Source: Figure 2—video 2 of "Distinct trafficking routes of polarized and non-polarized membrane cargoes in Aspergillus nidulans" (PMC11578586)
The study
The authors switch on production of fluorescently tagged plasma membrane proteins in living A. nidulans cells and film how the newly made proteins travel through the cell, in normal cells and in cells lacking particular trafficking proteins.

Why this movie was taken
It is part of the basic description of trafficking in cells with no trafficking protein removed. The green signal is UapA-GFP, a purine transporter of the plasma membrane, made from a promoter that is off in glucose and on in fructose; filming began after about 3 h of switching on. The strain probably also makes a second cargo, mCherry-SynA, but only the green channel is shown. Live young hyphae, spinning-disc confocal; each frame is a deconvolved maximum intensity projection of a z-stack. Single panel; printed clock runs from 0 to about 2 min 57 s, with distinct frames roughly 3 s apart (estimated from the frame count). Scale bar 5 µm.

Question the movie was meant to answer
What structures does newly made UapA-GFP label inside the cells, and how do they move over time?

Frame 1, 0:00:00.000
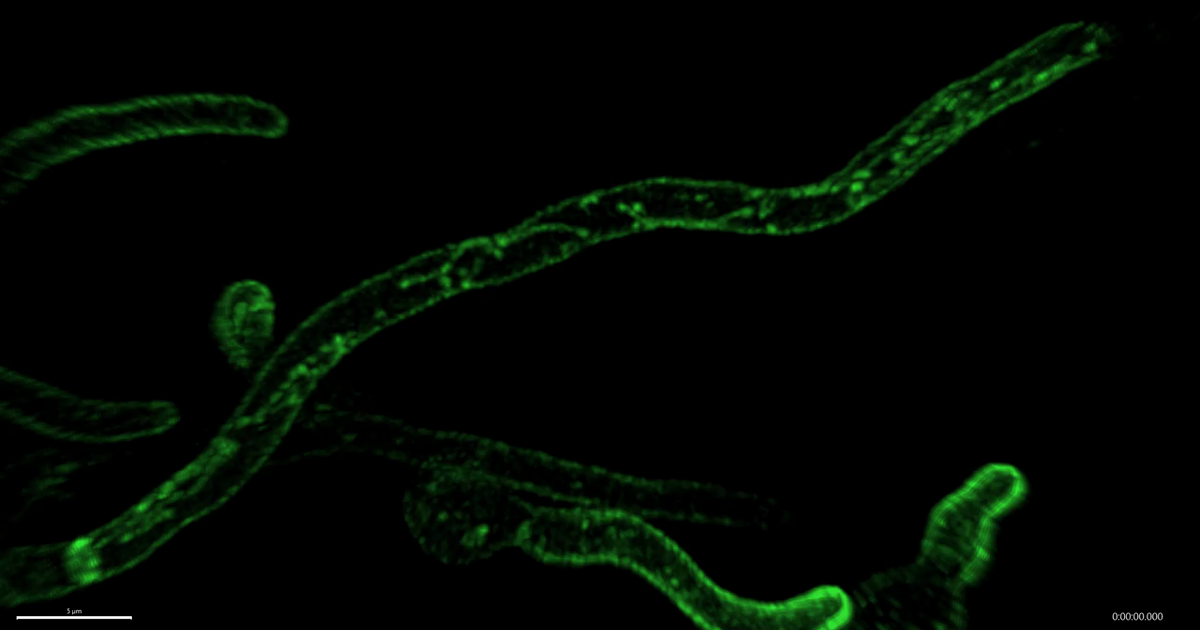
These are young hyphae of *Aspergillus nidulans*, walled tubes that extend at their tips and need a steady supply of new membrane protein. UapA, a purine transporter with many membrane-spanning segments, is inserted into the ER as it is made, leaves at ER exit sites in COPII-dependent carriers, and must reach the plasma membrane. In earlier work on this fungus, UapA reached the membrane along the whole hypha without needing conventional Golgi passage, whereas SynA is delivered toward the apex. Fructose has switched on UapA-GFP, so the movie asks which compartments carry it and how they move.

After about 3 h, the cells already hold UapA at both ends of its route. It outlines the flanks of the long hypha almost continuously, and a bright band across its older part is probably a septum lined by plasma membrane. Inside, UapA also marks strands and a partial network, probably ER, plus many puncta, densest toward the tip, which could be exit sites, transport carriers or endosomes. Unlabelled spaces between them may be nuclei or vacuoles. The long hypha has no bright apical cap, although two shorter cells label strongly at their tips, so distribution varies between cells. One still cannot show which structures move, or in which direction.

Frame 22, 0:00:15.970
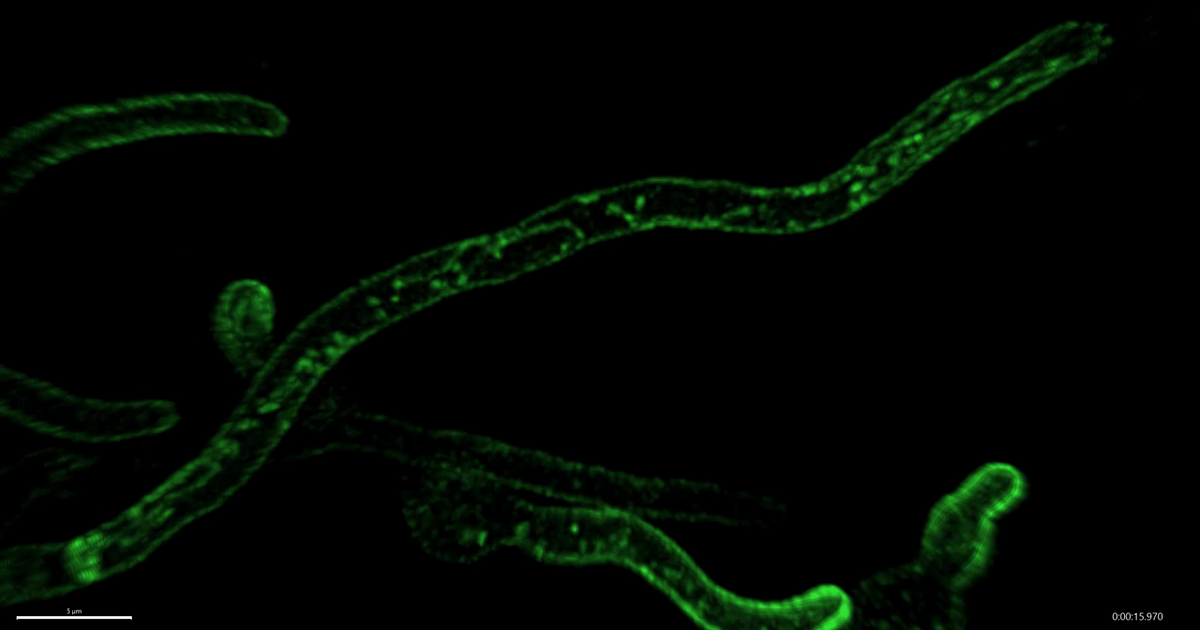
The internal UapA compartments rearrange within seconds, while the plasma membrane pool holds steady. Along the long hypha, the outline and septal band stay in place over 16 s, as expected for transporter already inserted in the membrane. Just behind the bend below the tip, a short branched structure gives way to separate puncta within about 9 s, and these have faded or moved by the end. Mid-hypha, part of the network likewise becomes more punctate, yet a longer strand beside it and a branched element nearer the tip persist, changing shape.

This mix fits ER tubules that are remodelled while carriers or exit sites form and disperse, though the movie does not show a punctum budding from a strand. The puncta have no clear net direction. In this fungus, motor-driven early endosomes can travel micrometres per second, too fast to follow at 3 s intervals, so the puncta that stay recognisable are probably slower or tethered. No arrival at the membrane can be resolved yet.

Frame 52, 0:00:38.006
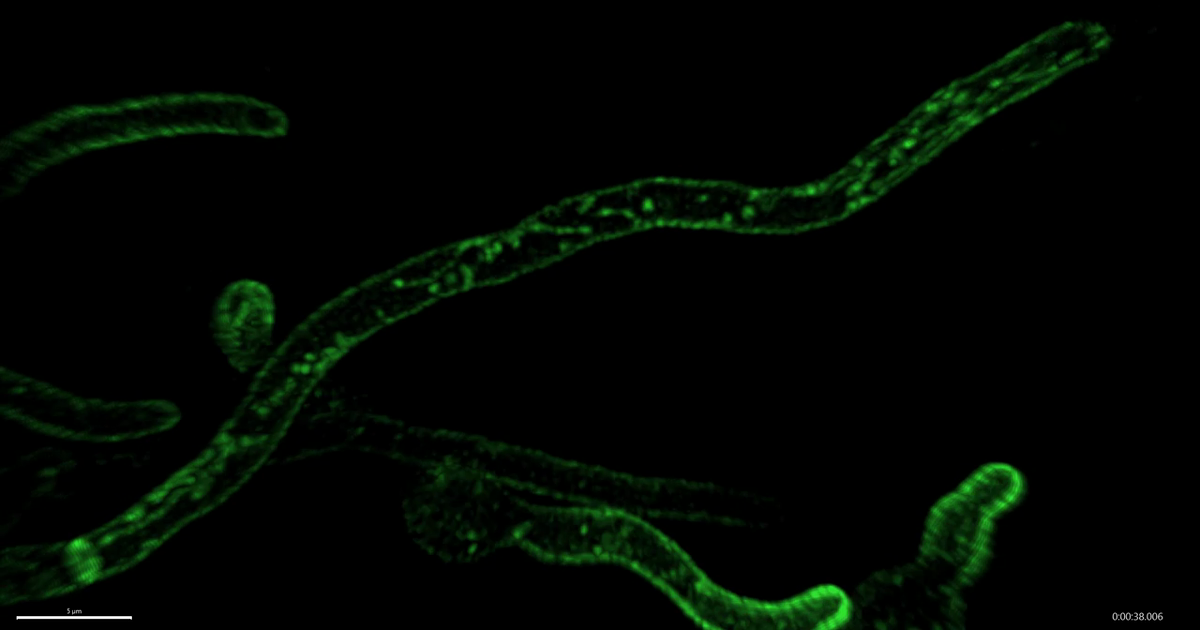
The UapA-carrying compartments keep reorganising locally, while their broad arrangement along the hypha is retained. Between the septum and mid-hypha, lengthwise strands break into beads and look continuous again within seconds. Just ahead of them, a cluster of puncta occupies the same stretch for 22 s although its members shift and regroup. About 5 µm behind the tip, a bright punctum has kept its place to within about 0.1 µm since the start. That fits ER tubules flexing and exchanging places, with exit sites or slow carriers held near them, better than a stream of cargo moving toward the tip.

Further forward, a small loop now lies beside the mid-hyphal strands, perhaps ER curved around a vacuole, though projection could join structures at different depths. Behind the bend, where puncta had faded, several are visible again; the frames do not show whether they formed there or travelled in.

The flank membrane and septal band persist but dim by several per cent, as other labelled cells do. That suggests bleaching, which could hide modest delivery to the membrane. The tip has not visibly advanced.

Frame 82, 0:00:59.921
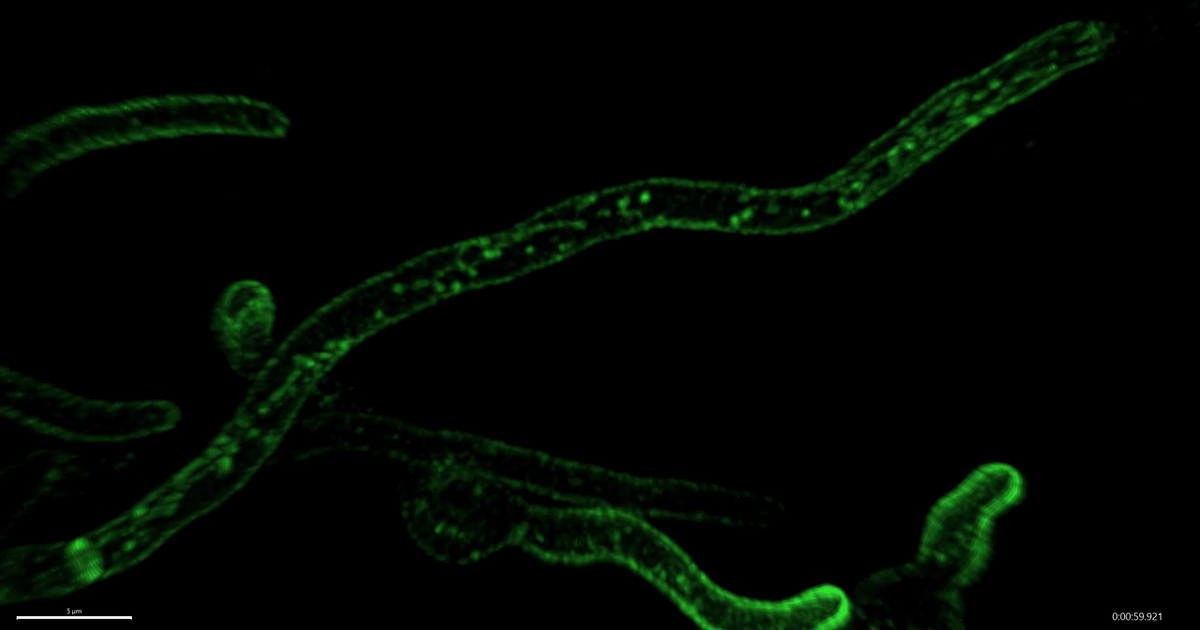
UapA-carrying membranes keep switching between linked and separate forms, while some puncta stay put. In mid-hypha, the loop and branched elements seen at 38 s give way to discrete puncta, so ER may outline whatever lies there only some of the time. A thin strand running forward beside them persists. Nearer the septum, the cluster of puncta holds its stretch of hypha throughout, with some members drawn into short strands by 60 s.

Just behind the crest of the hypha, a bright punctum has stayed within about half a micrometre along the hypha since about 19 s and has close neighbours by the end. Such low mobility suits an ER exit site or a tethered endosome better than a carrier in long-range transit; UapA alone cannot say which. In the short, bright-tipped hypha, puncta brighten at about 47 s and fade about 3 s later, but one is bright again at nearly the same spot by 57 s. This looks more like a tethered structure whose signal fluctuates than a fast population passing through.

The outlines of the flank membrane and septal band are unchanged, and no punctum can be followed into the membrane.

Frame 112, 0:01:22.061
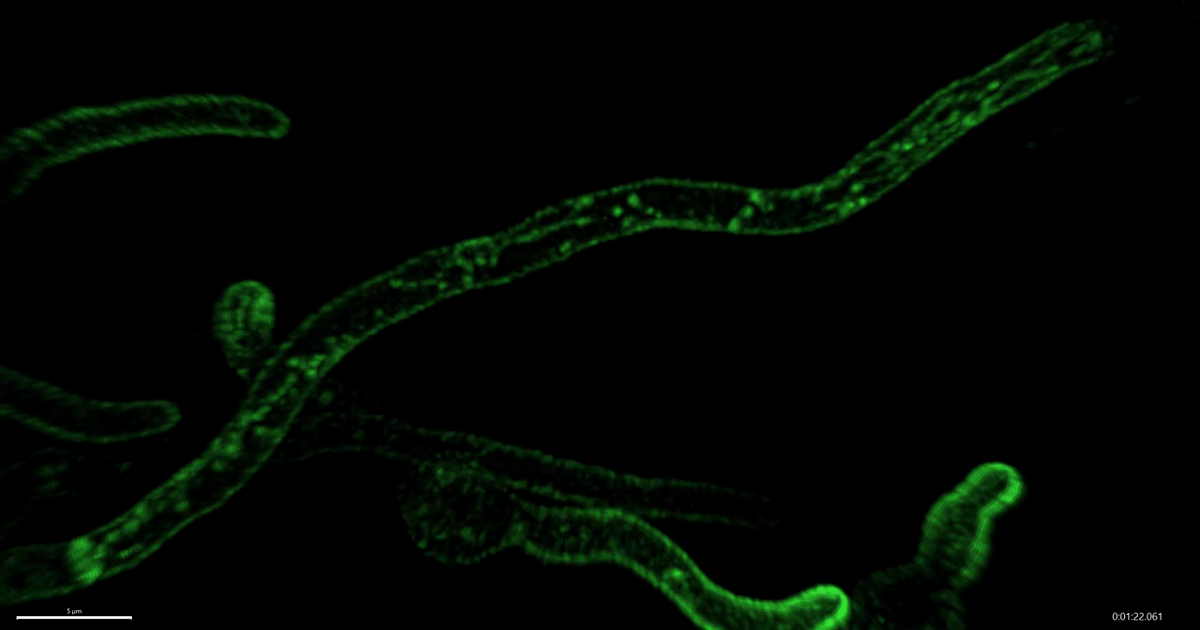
UapA-carrying membranes go on remodelling in place, and puncta now also become joined. Between the septal region and mid-hypha, two separate puncta are linked by a thin strand within about 3 s, and the strand persists to 82 s. This probably reflects an ER tubule extending or moving between sites, although chance alignment in projection remains possible. In mid-hypha, a loop is visible again where the earlier one lay, so ER may repeatedly outline the same organelle.

Puncta differ in lifetime. One behind the crest is still within about half a micrometre of its former position, supporting a tethered structure. Another flares at the hyphal edge at about 63 s and has dimmed 3 s later. A third sits against the flank near the septum from about 69 to 76 s, then is gone. It could be a docked carrier or an endocytic site, but its disappearance does not demonstrate fusion; brief spots had also flashed along this flank at about 44 and 54 s, so the stretch may be a recurrent site.

The membrane outline and septal band do not clearly brighten.

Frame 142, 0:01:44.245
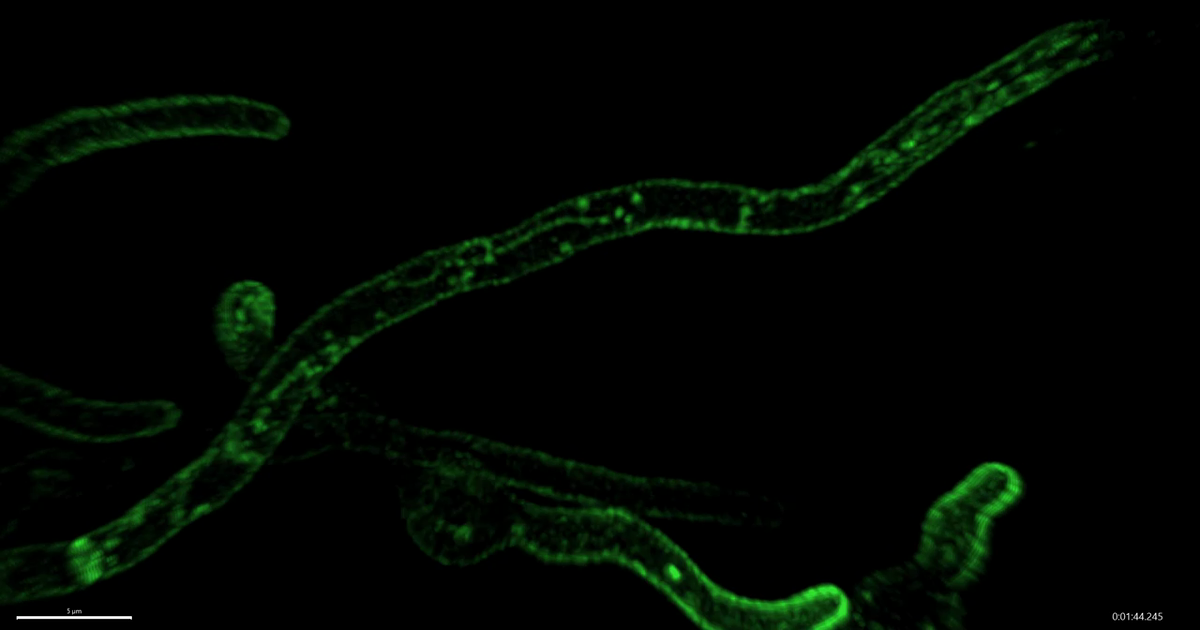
The internal UapA network continues to reshape over seconds without shifting along the hypha. Between the septal region and mid-hypha, beaded elements become a branched strand by about 1:28, look beaded again a few seconds later, and form a more continuous lengthwise strand by 1:44. Just behind them, an unlabelled space about 2.5 µm long, already recognisable at about 1:06, is well bordered by UapA by about 1:32, probably ER flanking a nucleus or vacuole. Past the crest, two puncta on opposite sides of the hypha give way to a crosswise strand by about 1:35, another link consistent with ER tubule movement. It forms where a punctum has held its place since the start, so it is probably anchored.

The bright punctum behind the crest also still holds its place, now for well over a minute. In the short, bright-tipped hypha, a punctum brightens, dims and brightens again at nearly the same spot, again suggesting a tethered structure whose signal fluctuates. The plasma membrane and septal band keep their outlines, with no insertion resolved.

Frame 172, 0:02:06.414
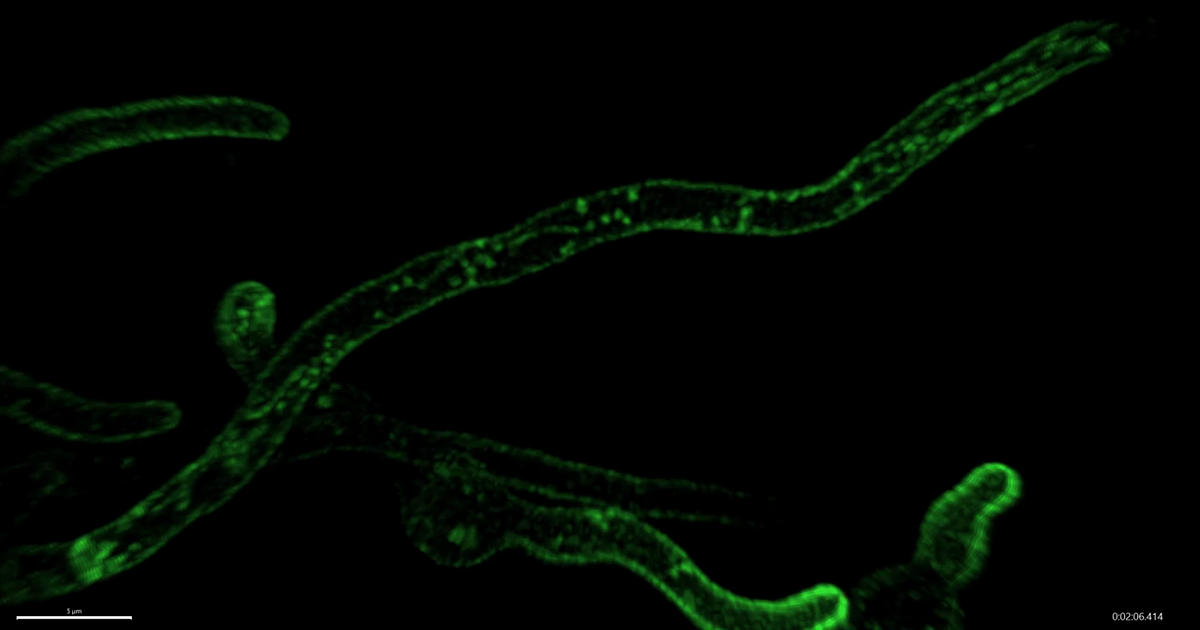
UapA-carrying membranes keep changing form around landmarks that stay put, and UapA begins to gather beside the septum. From about 1:50, several puncta crowd the tipward side of the septal band, and the signal just ahead of it is about 1.6 times that of the first minute, while the band itself dims slightly. Supply from nearby ER or endocytic uptake from the septal membrane could each do this.

Behind mid-hypha, the lengthwise strand breaks into short pieces by about 1:50, forms roughly parallel strands by 1:57, and is largely beaded again by 2:06. This repeated return is what a remodelling ER network, with exit sites along it, would probably produce; a passing wave of cargo would not be expected to reverse this way. The unlabelled space ahead of the septum stays open, although its border varies, so it probably holds a nucleus or vacuole.

In mid-hypha, the long strand becomes thinner and more beaded but keeps its course, and the loop gives way to puncta. The crosswise strand past the crest lasts, so it is longer-lived than a fleeting ER link; an anchored tubule or a nascent septum are possible. The punctum behind the crest also holds its place, though dimmer. The bright punctum in the short, bright-tipped hypha is lost, without evidence of fusion. The plasma membrane does not clearly brighten.

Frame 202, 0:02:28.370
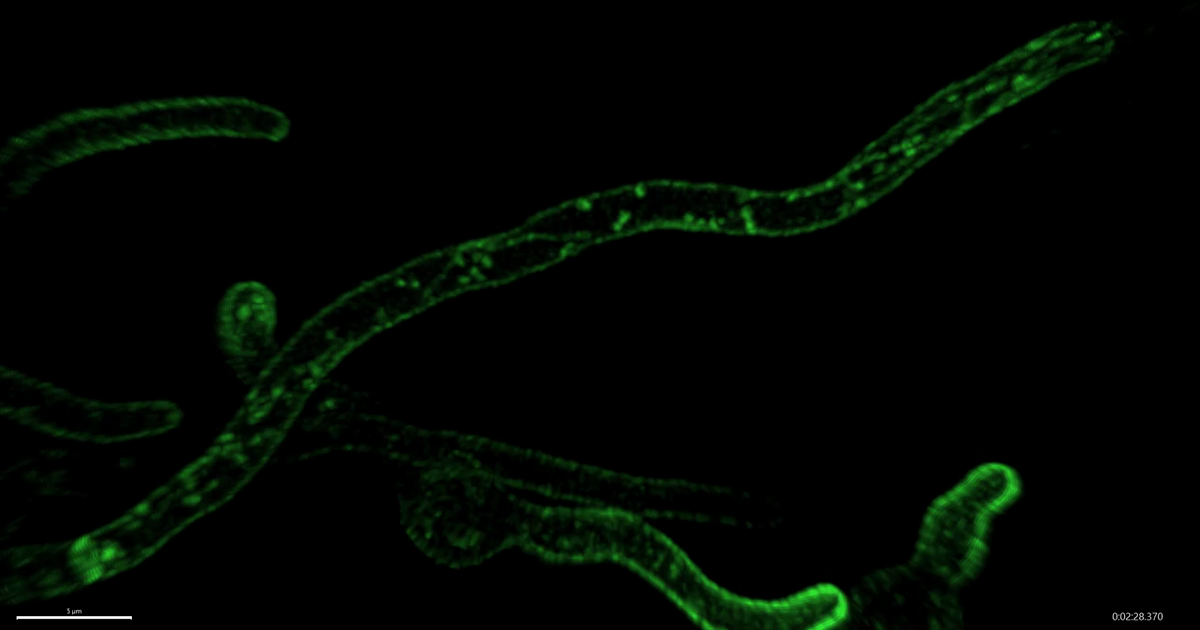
One UapA-carrying body now runs toward the apex, unlike the membranes around it. It lies about 3 µm behind the tip from about 2:13 to 2:19, lengthens along the hypha at 2:22 and reaches the apex by 2:28, covering about 2.4 µm at an average of 0.25 µm/s. Organelles hitchhiking on early endosomes in this fungus run at about 1.7 µm/s [PMC9882315], so this may be a slower carrier, a pausing one or an extending tubule.

Beside the septum, puncta give way to a single large bright body by about 2:22, and the signal there is about twice that of the first minute. Further ahead, UapA at the front of the unlabelled space advances backward, and by 2:28 short elements lie across it: tubules may cross above or below an organelle, or the organelle may have moved.

The crosswise strand spans the hypha most fully until about 2:19, then tilts and thins by 2:25, which a closing septum would not be expected to do. In mid-hypha, a pair of puncta stays side by side from about 2:16, suggesting tethered exit sites or endosomes. Near the crest, separate puncta give way to a brighter, elongated body, through clustering or merging.

The plasma membrane is steady; delivery remains unresolved.

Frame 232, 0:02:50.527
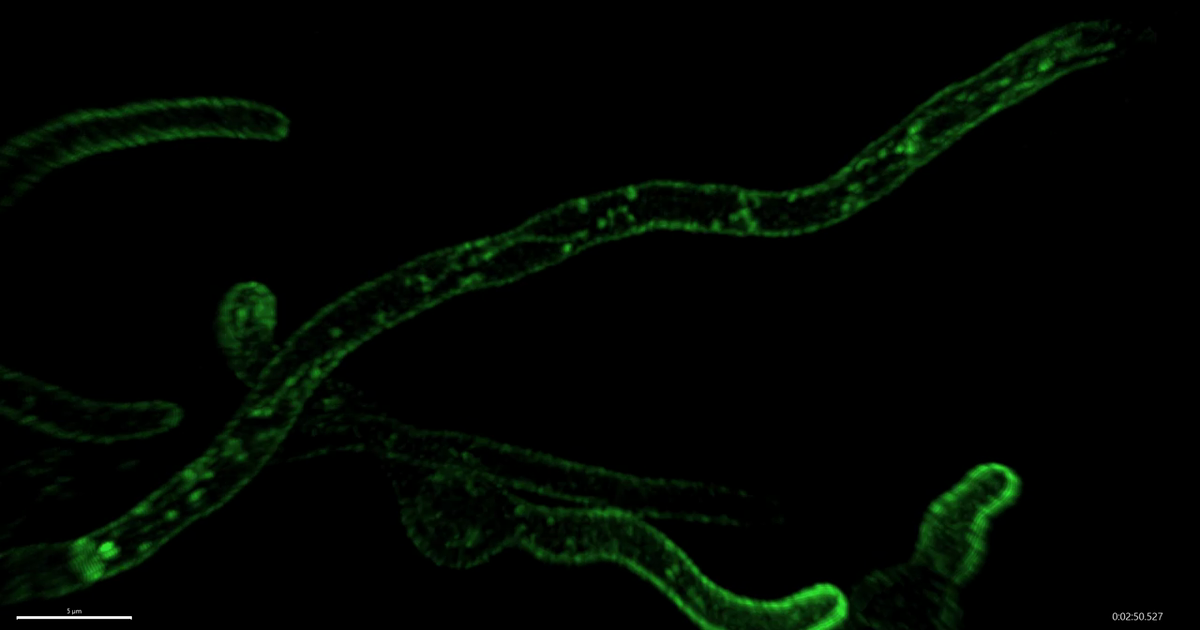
UapA-carrying membranes keep alternating between linked and separate forms. Between the septal region and mid-hypha, short pieces line up into roughly parallel lengthwise strands by about 2:38, then look more beaded by 2:50. This further reversal fits ER remodelling in place better than cargo streaming toward the tip.

The body that reached the apex is gone by about 2:32, without apical brightening; fusion, dispersal and movement out of depth cannot be told apart. Near the crest, the elongated body lasts only about 6 s and is separate puncta by 2:35, so its formation was probably temporary clustering rather than lasting fusion. The crosswise strand becomes oblique and irregular, with puncta along it; this weakens the septum idea further and favours a flexible, anchored ER element. Beyond the bend, UapA concentrates in a bright cluster by about 2:38 that remains at 2:50, where a punctum had held its place through the first two minutes, perhaps a long-lived exit site or endosome that gathers neighbours. Just ahead of the septum, the gathered UapA fluctuates but stays about twice its early level and stands out strongly by 2:50; UapA alone cannot distinguish ER exit from endocytic traffic.

The plasma membrane stays steady, so its supply route remains unresolved here.

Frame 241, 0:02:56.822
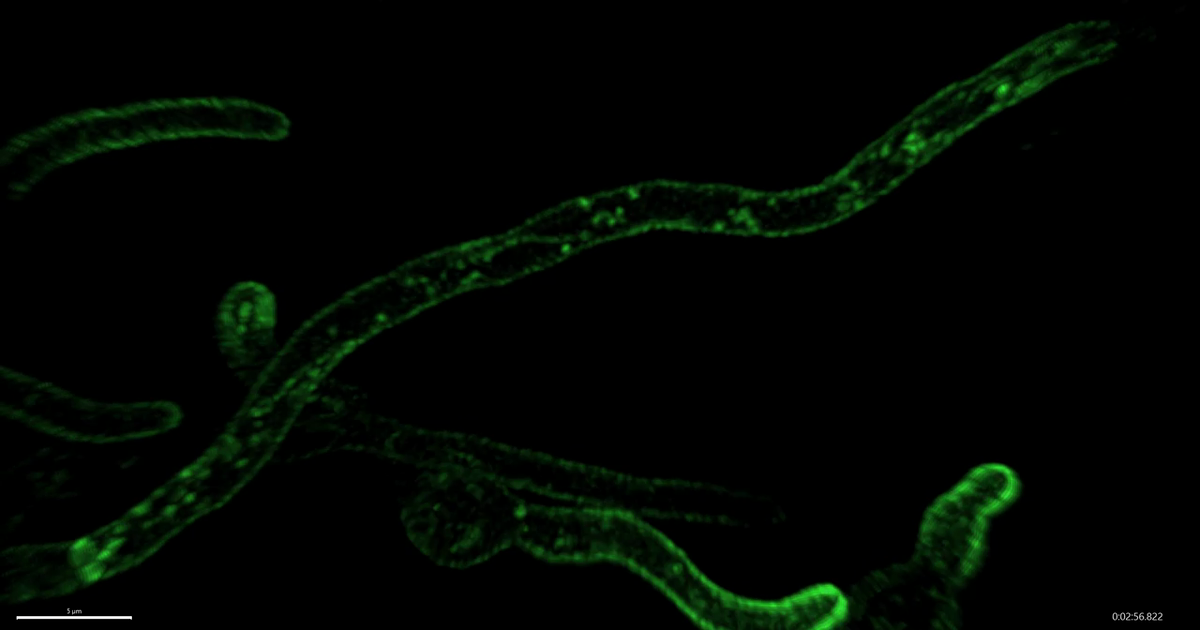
UapA-carrying membranes are still reorganising locally as the movie ends. Just ahead of the septum, the bright punctum becomes irregular within about 3 s, and a dimmer, elongated element occupies its place by 2:57. This suggests spreading, splitting or movement in depth rather than delivery, as the adjoining membrane does not brighten. Further forward, beads give way to short oblique pieces and then beads again.

Past the crest, the crosswise strand is still recognisable at about 2:53 but is a compact group of puncta by 2:57. It was therefore probably a long-lived ER link or a row of tethered puncta, and a nascent septum is now unlikely. Beyond the bend the cluster persists. Nearer the tip, a punctum appears to step about 1 µm tipward from 2:50 to 2:53, and by 2:57 a bright one has appeared further back, close to where a punctum had long held its place; its origin is unseen.

Over three minutes, UapA marks a steady membrane pool and a restless internal network. Most puncta that can be followed stay within about half a micrometre and show no net drift, although a few bodies near the apex moved tipward. That is compatible with local supply along the flanks, but no insertion event shows it.

